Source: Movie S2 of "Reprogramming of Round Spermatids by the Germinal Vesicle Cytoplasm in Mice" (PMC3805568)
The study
The authors treat mouse round spermatids with a lysate of germinal vesicle (GV) stage oocyte cytoplasm or with lysis buffer alone, inject them into mature metaphase II oocytes with or without an extra nucleolus from a GV oocyte, and follow embryo development.

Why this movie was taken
It documents the method for collecting nucleoli from GV-stage oocytes of BDF1 mice (C57BL/6 × DBA/2), using a micromanipulator with a piezo drive unit. The oocyte is in Hepes-CZB medium with 0.1 mg/ml dibutyryl cyclic AMP and 7.5 µg/ml cytochalasin B. It is a single view in transmitted light, with no fluorescent marker, and shows one oocyte inside its zona pellucida with glass tools on both sides. The caption gives the pipette's inner diameter as 10–12 µm, but the methods text says about 5 µm, so its size is unsure. No clock or scale bar is visible in the frames seen; the frame interval is not stated.

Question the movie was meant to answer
How is the manipulation carried out, and what happens to the oocyte, the GV and the nucleolus during it?

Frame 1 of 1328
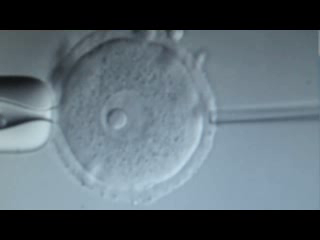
This fully grown mouse oocyte is still arrested in prophase of meiosis I: its germinal vesicle (GV), the large nucleus, is intact, with a faint smooth outline in the granular cytoplasm. Inside it, one round, sharply refractile nucleolus lies toward the holding-pipette side. From other work, such nucleoli are dense protein bodies, largely silent for ribosomal RNA synthesis at the end of growth. They disperse when the GV breaks down, and their material is needed to form nucleoli in the embryo's pronuclei, which is why an extra one might matter to an egg given a spermatid nucleus.

Dibutyryl cAMP in the medium should keep protein kinase A active and CDK1 restrained, so the nucleolus stays whole for collection. Cytochalasin B should weaken the cortical actin, letting the membrane stretch around a pipette rather than tear. The procedure will test how far the cell and nucleus can deform and whether the nucleolus comes out as one body.

For now the oocyte looks undisturbed. Suction holds it by the zona pellucida, the glycoprotein coat, which still carries a few attached fragments, probably cumulus remnants. The collecting pipette meets the zona on the opposite side, and the oocyte surface beneath remains smoothly rounded, with no sign of entry.

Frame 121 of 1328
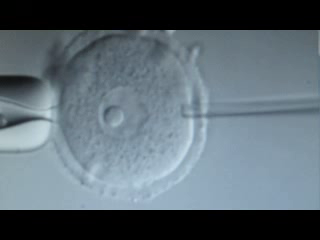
The zona pellucida has given way, and the collecting pipette now reaches the oocyte. The coat held the tip at its outer edge for most of this interval. Between the last two moments sampled, the tip crossed it and the space beneath, and it now overlaps the oocyte's margin. The zona is not drawn inward around the shaft, which suggests a local perforation, probably by piezo pulses that break the stiff glycoprotein mesh with little sustained push. Still, the oocyte and its coat are slightly compressed toward the holding pipette, so some force was transmitted.

The cytoplasm shows no leakage or collapse. The plasma membrane probably folds inward ahead of the tip, as expected with cytochalasin-weakened cortical actin, but this view cannot distinguish that from puncture, or from a tip partly above the cell.

The GV and its round nucleolus remain intact. The nuclear border is more distinct, probably from a small shift in focus or tilt rather than a change in the nucleus.

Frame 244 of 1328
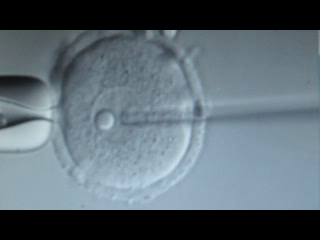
The germinal vesicle (GV) now yields to the collecting pipette and carries its nucleolus ahead of it. The tip crosses the cytoplasm to the nuclear border, then continues more slowly inside the former GV outline until it nearly reaches the nucleolus. Once the tip meets that border, the nucleolus and the far side of the GV shift together toward the holding pipette. The nucleus therefore seems to move and indent partly as a unit, with nucleoplasm probably passing the push to the nucleolus.

The nucleolus stays round and single, as expected of a dense, cohesive body. The near side of the GV can no longer be told apart from the tip, so the envelope may be stretched around the glass or already pierced.

The shaft now looks granular, which could mean cytoplasm drawn in or cytoplasm seen above or below it. The oocyte surface holds its shape around so deep an entry, which fits a cytochalasin-softened cortex, though membrane continuity remains unresolved.

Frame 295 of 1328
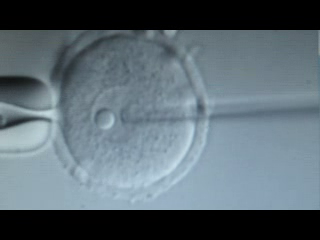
The germinal vesicle (GV) and its nucleolus hold steady with the pipette mouth parked just short of the nucleolus. The gap between glass and nucleolus stays almost constant, so the nucleolus is neither being drawn in nor pushed further. Any suction must be too weak to move it, or is not yet applied. The nucleus also does not visibly spring back while the tip stays in place. That would suit either an envelope held indented by the glass or one already breached, so this pause does not settle which.

By the end, the far GV border is clearer, the tip fainter and the oocyte slightly wider, with the holding pipette's bore changing appearance too. This is most likely refocusing, perhaps to line up nucleolus and mouth, rather than the cell swelling.

The nucleolus remains round and the cytoplasm shows no obvious leakage or collapse, so the oocyte tolerates a sustained deep entry, probably helped by its cytochalasin-softened cortex.

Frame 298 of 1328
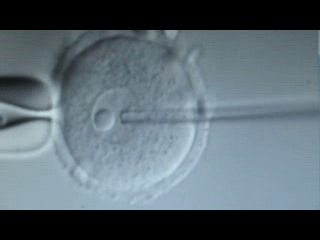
The germinal vesicle (GV) and nucleolus stay essentially where they were. A refocus in these few frames sharpens the pipette rim, the GV border and the nucleolar edge together, so glass and nucleolus now lie at nearly the same depth. The nucleolus looks less bright for the same reason, not because it is dispersing.

The GV keeps a smooth, convex far and upper border around clearer nucleoplasm, so it has not collapsed. The tip appears to lie within that outline, but the near envelope still cannot be traced, leaving it either wrapped around the glass or pierced.

The nucleolus sits close to the far envelope and is about one and a half times as wide as the pipette tip. For a typical 70–80 µm oocyte, the tip would be roughly 7 µm across outside, which favours the methods' 5 µm bore over the caption's value. The nucleolus would then have to squeeze through the mouth or be held against it.

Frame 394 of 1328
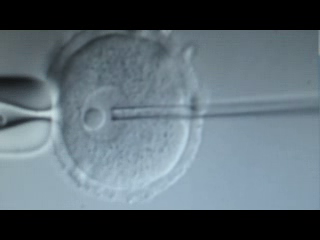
The oocyte now takes up a second, gentler push that moves the germinal vesicle (GV) and nucleolus deeper, toward the holding pipette, without separating them. For most of the interval they hold still while the tip is refocused. Then pipette, GV and nucleolus advance together, and the nucleolus keeps nearly the same gap from the mouth, so the tip is not catching up with it and there is no sign of suction capture.

The cell surface and zona on the entry side follow the shaft inward by almost as much, and the oocyte becomes slightly shorter along the pipette axis. The shaft therefore slides little through its entry site and mostly drags and compresses the whole cell. This would suit a plasma membrane, and perhaps GV envelope, still stretched around the glass, but friction at the zona could do the same.

The GV's far border stays smooth and the nucleolus round, so neither shows damage from the load. The cytoplasm between GV and far cortex thins, probably flowing around the nucleus.

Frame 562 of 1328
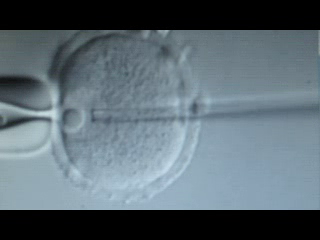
The pipette now drives the germinal vesicle (GV) and nucleolus across the remaining cytoplasm to the cortex beside the holding pipette. The advance is slow and stepwise. The nucleolus first runs slightly ahead of the mouth, then slows as it nears the cortex, and the tip closes the extra gap without touching it. Stretched envelope, nucleoplasm or slight outflow from the pipette could transmit such a push. There is still no sign of suction capture.

Unlike in the previous push, the entry-side surface and zona barely follow, so the shaft slides through its entry site. The earlier dragging was therefore probably friction that has now been overcome, though a lengthening membrane sleeve remains possible.

The GV becomes crowded against the far cortex and its outline is harder to follow, through flattening, a focus change or both; rupture cannot be established. The nucleolus stays round. The cortex and zona, backed by the holding pipette, now probably serve as an anvil, limiting further escape from the mouth.

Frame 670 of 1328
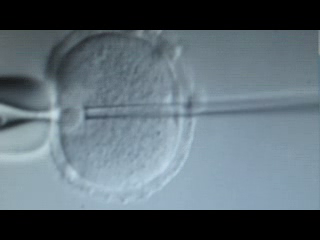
The cortex beside the holding pipette now stops the nucleolus, and the collecting pipette closes on it. At first everything holds still, with a constant gap. A faster advance then removes over half of that gap while the nucleolus barely moves, and a later small step leaves the mouth almost against it in this projection. The nucleolus does not travel toward the glass, so positioning rather than suction explains the approach.

The entry-side surface and zona again follow the shaft inward by nearly as much as the tip advances, shortening the oocyte along that axis. Friction was therefore not overcome for good, as I suggested; intermittent sticking and sliding fits better, though a stretched membrane sleeve could also contribute.

Smoother material beside the nucleolus, along the far cortex, is probably germinal vesicle nucleoplasm squeezed sideways; its envelope still cannot be traced. The nucleolus remains single and outside the bore. Its edge softens just as the glass sharpens, which reflects refocusing rather than dispersal and means that the two need not lie at the same depth.

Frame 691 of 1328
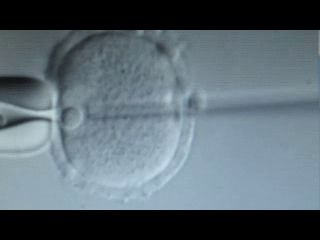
The nucleolus and the cell around it stay essentially still, while a focus sweep shows that the nucleolus and the collecting pipette's mouth lie at different depths. When the glass rim is sharpest, the nucleolus nearly dissolves into its surroundings; when the nucleolus regains a crisp, round edge, the shaft fades. The nucleolus is therefore intact and undispersed.

A depth gap remains, although the mouth looks almost against the nucleolus in projection. That misalignment, with a small sideways offset, could help explain why the nucleolus has not been captured. They looked closer in depth before the long push, so the nucleolus may have slipped above or below the glass as the germinal vesicle was pressed against the curved cortex, though the tip could have shifted instead.

The holding pipette sharpens along with the nucleolus, so the collecting tip is probably the one off the oocyte's mid-plane. Smoother material, probably nucleoplasm, still flanks the nucleolus, but the nuclear envelope's state remains unresolved.

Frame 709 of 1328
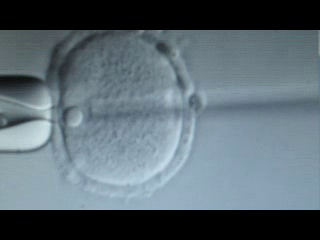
The nucleolus stays trapped against the far cortex, uncaptured and essentially motionless, as does the rest of the oocyte. What changes is the focal plane. The holding pipette and the cell and zona margins sharpen while the collecting shaft blurs further. This supports the last note's view that the collecting tip lies off the oocyte's mid-plane, with the nucleolus closer to that plane.

The nucleolus turns from a disc with a bright ring into a smaller, evenly bright one. Its apparent shrinkage of about a tenth comes as the ring disappears and brings it back to the width it had inside the undisturbed germinal vesicle. It therefore most likely reflects the optics of a dense, refractile sphere rather than compaction or dissolution, and the long push has left the nucleolus's size unchanged. My earlier comparison of nucleolar and tip widths is only approximate.

The gap to the mouth shows no clear closure, so there is still no evidence of effective suction. Smooth material, probably nucleoplasm, persists along the cortex beside the nucleolus, and the oocyte margin remains rounded without leakage. The nuclear envelope's state is still unresolved.

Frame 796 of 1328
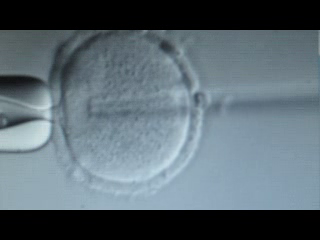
Suction now captures the nucleolus. It leaves the far cortex and reaches the mouth while the glass stays nearly still, narrows as it enters, and disappears from the oocyte soon after. This is the first clear movement toward the tip, so flow into the bore must be carrying it. The dense body apparently deforms to pass the narrow opening, with no visible fragments left behind. The earlier failure was therefore probably due mainly to insufficient suction, and the nucleolus was not firmly trapped at the cortex.

An irregular front then creeps along the shaft, reaching just outside the zona by the end. It is probably the leading edge of aspirated nucleoplasm or cytoplasm, possibly with envelope; the nucleolus itself cannot be identified within it.

The oocyte lengthens slightly along the pipette axis, its entry side bulging back outward, as expected if compression relaxes. It remains rounded without obvious leakage. Smooth material persists ahead of the mouth, so some nucleoplasm may remain, but whether the nuclear envelope was pierced or drawn in is still unresolved.

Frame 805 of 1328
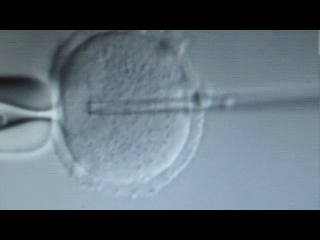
The oocyte holds still after losing its nucleolus, and refocusing on the collecting pipette lets its contents be checked at the level of the glass. No round, refractile body lies at the mouth or against the far cortex in this plane either, which strengthens the view that the nucleolus was drawn into the bore rather than hidden by focus.

The material just inside the mouth looks smoother than the surrounding granular cytoplasm, so it is probably mostly nucleoplasm, perhaps with some medium. Just outside the zona, the front in the shaft now appears as a compact bright spot, only slightly farther out. Weak residual suction could explain that shift, but so could refocusing. The spot may be the nucleolus or the edge of aspirated material; its shape cannot decide.

The oocyte margin stays smooth and the tip stationary, with no sign of collapse. Smooth material still lies between mouth and far cortex, so some nucleoplasm probably remains, but no envelope can be traced.

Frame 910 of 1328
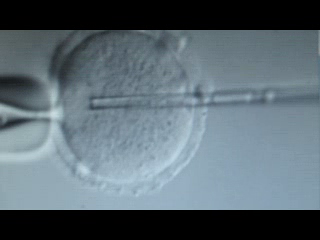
Suction is still drawing material out of the oocyte, which settles my last doubt: the bright spot's outward shift reflects flow as well as refocusing. Inside the bore, the compact spot and a smooth, rod-like body behind it move away from the zona with nearly constant spacing, slowly at first and faster toward the end, as if carried in one fluid column. The rod's rear finally clears the zona, leaving a discrete body with rounded ends, and another bright piece follows it beneath the entry-side cortex.

The rod is the best candidate for the bulk of the nucleolus, moulded into a cylinder by a bore about half its own width; its smooth, refractile look fits. Yet at just under two nucleolar widths long, it holds only roughly half of the nucleolus's volume. The spot ahead and the piece behind may therefore be nucleolar fragments pinched off in the narrow glass, although fluid interfaces or membrane-bounded nucleoplasm could look similar.

Nearer the mouth, a lengthening smooth stretch probably means more nucleoplasm is entering. The oocyte stays rounded, lengthening only slightly toward the entry side, so it tolerates the loss without visible leakage. The envelope's fate remains unresolved.

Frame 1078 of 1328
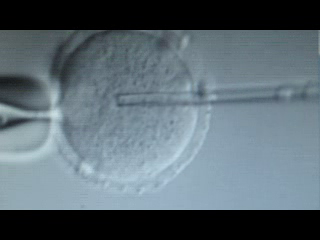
Suction first carries the captured material far up the bore, then the flow turns back while the pipette begins to leave the oocyte. The spot, the rod and a shorter bright body that followed them past the zona speed outward and mostly leave view in that order, with a small fleck last. The fleck then stops and turns back, and the short body and an edge behind it reappear, drifting toward the oocyte even as the glass withdraws. Outflow has replaced suction, probably to halt the column and keep the nucleolus near the tip. Bodies cannot easily overtake each other in so narrow a tube, so the rod should lie behind the short body.

During this reversal, a smooth, rounded zone becomes conspicuous between the mouth and the far cortex. It is probably remaining germinal vesicle nucleoplasm, perhaps partly refilled by expelled fluid. As the tip backs off, the border of this zone follows it as a blunt cone, then lets go and rounds up. The glass was therefore probably pulling on a cohesive nuclear border, perhaps envelope, though sticky or still-flowing nucleoplasm could do the same. The zone dims a little as the tip leaves but stays traceable.

The entry-side surface and zona follow the shaft outward only slightly, and the oocyte stays round without visible leakage.

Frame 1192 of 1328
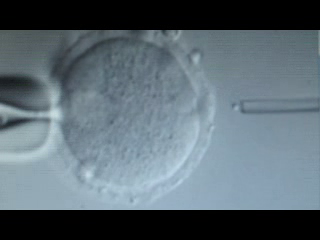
The oocyte survives the pipette's exit without visible lysis, and what remains of its germinal vesicle (GV) stays behind as a smooth, rounded body near the holding pipette. This body grows clearer while the glass retreats, and it measures about four-fifths of the original GV's width, so the nucleus has probably lost nucleoplasm as well as its nucleolus. It contains no refractile nucleolus, which fits removal of the nucleolus from a partly retained nucleus. Its curved border suggests that the envelope persists or has closed, though a pocket of nucleoplasm could look alike.

The tip leaves steadily at first, then quickly clears cell surface and zona. The entry-side surface stays slightly flattened, with a pale patch beneath it, probably disturbed cortex. No membrane strand visibly trails from the glass, so the surface has probably sealed, helped by its cytochalasin-softened cortex.

During withdrawal the larger bodies in the bore hold nearly still as the glass slides past them, so they approach the mouth; they then travel out with the pipette and beyond view. The small particle now at the mouth is too small to be the whole nucleolus. It is probably the fleck that entered last and so leaves first, either cell debris or a minor nucleolar fragment.

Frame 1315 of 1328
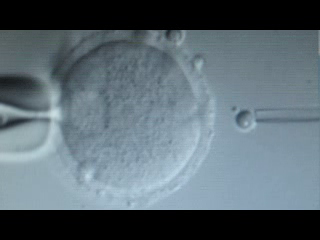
The nucleolus comes back out of the bore in pieces and fuses into one sphere. A short body reaches the mouth first and rounds into a ball about three-fifths of the nucleolus's original width. The rod then runs into this ball; the pair is briefly two-lobed, becomes smooth and grows as the bore empties. A last bright body joins and adds little. This reverses the order in which the bodies entered, so they are most likely the trailing piece, the rod and the leading spot. The final sphere is as wide as the nucleolus was inside the germinal vesicle (GV), so together they carry about its whole volume, with the rod supplying more than half. The narrow glass therefore probably split the nucleolus.

Such prompt fusion and rounding suit a liquid-like body with surface tension better than elastic recoil. In other work, the outer component of frog oocyte nucleoli also rounds up like a droplet when ejected from a pipette (PMC12146704). Fusion argues against a complete membrane around each piece, though a thin cover of cytoplasm or nucleoplasm is possible.

The sphere then keeps its size at the mouth; its bright spot could be an enclosed cavity or a lens effect. The oocyte stays round, and its smooth GV remnant shows no nucleolus, so the collection looks successful without visible lysis.

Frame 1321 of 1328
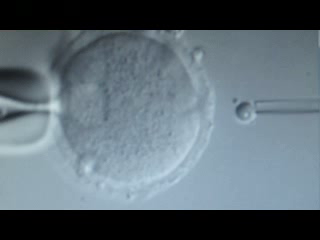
The nucleolus and the oocyte it came from show no visible change over these few frames. Cell, holding pipette, nucleolus and collecting pipette all shift together by the same amount, so the view moved rather than the biology.

The freed nucleolus keeps its round outline, size and bright spot at the pipette mouth. It is neither swelling nor dispersing in the medium over this short time. That fits a cohesive body, but need not mean that the bare protein resists the medium: in other work, a nucleolus removed this way carries a thin cover of cytoplasm that protects it from dissolving (PMC8066131), and this view could not resolve such a cover. The small particle stays close beside the sphere, as it did when the glass last moved, so it is probably stuck or tethered there and says little about flow. Adhesion and weak suction both remain possible holds.

The oocyte stays rounded, and the smooth germinal vesicle remnant persists beside the holding pipette, still without a visible nucleolus. Whether its envelope is intact remains unresolved.

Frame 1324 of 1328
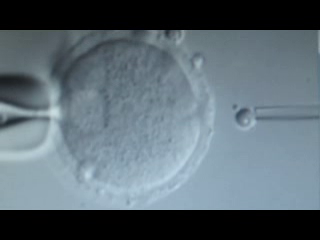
The oocyte and its extracted nucleolus again show no visible change. The cell, nucleolus, particle and both pipettes shift together, so the view moved. Because the pipette did not move relative to the cell, this shift does not test how firmly the nucleolus is held at the mouth, and it cannot separate adhesion from weak suction.

The nucleolus keeps its size, smooth round edge and bright spot, so the fused pieces have apparently finished rounding into one body. The germinal vesicle remnant also persists as a smooth region beside the holding pipette, without a visible nucleolus. Its border looks marginally crisper, which is within the sharpness flicker between frames and does not show whether the envelope has resealed.

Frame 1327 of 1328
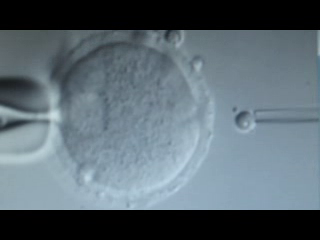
The oocyte and its extracted nucleolus end the movie without further visible change. Cell, nucleolus, particle and both pipettes again shift together, so the view moved and the hold at the pipette mouth is still untested.

The nucleolus stays a single smooth sphere outside the cell, as wide as it was inside the germinal vesicle (GV), as expected of a liquid-like body whose pieces have fused after passing through a narrower bore. The oocyte remains rounded inside its zona pellucida, without visible leakage. The smooth GV remnant persists beside the holding pipette, smaller than the original nucleus and with no nucleolus visible in this plane. Together these support a removal that took the nucleolus and probably some nucleoplasm but left much of the GV behind, with cytochalasin probably helping the cell surface to yield and close.

Whether the GV envelope was pierced and resealed stays unresolved. So does any function: a restored shape does not show that this nucleolus can support an embryo's pronuclei, or that the oocyte stays viable for long.

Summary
The oocyte is held in prophase I, with dibutyryl cAMP expected to keep its germinal vesicle (GV) intact and cytochalasin B to soften its cortex. Times are frame numbers because the interval is unknown. At frame 1 the GV contains one round nucleolus. The collecting pipette crosses the zona pellucida by 121 and reaches the GV by 244. Between 298 and 670, GV and nucleolus move toward the cortex beside the holding pipette, while the cell deforms without visible leakage. The nucleolus stalls there, partly out of depth alignment with the mouth (691–709). Suction then captures it, and it has entered the mouth by 796. A leading spot, a rod and a shorter body, probably pieces of the nucleolus, travel up the bore (by 910 and after); flow then reverses and the pipette begins to leave (by 1078), tugging on the border of the remaining GV before releasing it. By 1192 the pipette is out, leaving a rounded oocyte and a smooth GV remnant without a visible nucleolus. Outflow brings the pieces back in reverse order, and they fuse into one sphere as wide as the original nucleolus (by 1315). Sphere and oocyte then look stable to 1327.

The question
The movie answers partly. It clearly shows the mechanical sequence: zona penetration (121), entry to the GV (244), displacement toward the far cortex (394–709), suction capture (796), withdrawal (1192) and expulsion (1315). The oocyte deforms but shows no lysis through 1327. The nucleolus most likely splits in the narrow bore and reforms outside. Some pieces passed out of view between 910 and 1192, but their reversed order and combined volume support their identity. A smooth GV remnant about four-fifths as wide as the original persists (1192, 1327), so only part of the nucleus was removed. In the companion movie of whole-GV removal, where the pipette is wider relative to the oocyte, suction continues until no smooth zone is left. Whether the plasma membrane or nuclear envelope was pierced, stretched or resealed is not shown, nor are later viability and nucleolar function.

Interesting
1. Separate pieces fuse promptly into one smooth sphere (by 1315). This suggests a liquid-like nucleolus with surface tension, in line with coalescing nucleoli in mouse oocytes (PMC9424315) and droplet-like rounding of the outer nucleolar component in frog oocytes (PMC12146704). I am confident of the fusion, less so that every piece is purely nucleolar. Timed micropipette aspiration and relaxation, with a labelled nucleolar protein and a membrane dye, would test identity, mechanics and any protective cover.

2. The GV border follows the retreating mouth as a cone, lets go and rounds up (by 1078), and the remnant stays smooth without a visible nucleolus (1192–1327). Its envelope may have persisted or resealed, so the nucleolus may not be needed to keep this shape briefly. Confidence is moderate for the remnant, low for the envelope. Labelled lamin, a membrane dye and a nuclear-import reporter could test closure, and DNA staining would show whether chromatin was lost.

3. The remnant stays near the cortex after the pipette leaves, rather than returning to the GV's starting position. In other work, actin-driven activity centres the mouse oocyte nucleus, and injected oil droplets are almost immobile under cytochalasin D (PMC7054987), so cytochalasin may prevent recentring here. This is speculative, since the time may be too short or the remnant damaged. Tracking displaced, intact GVs after drug washout, against continued cytochalasin, would test it.

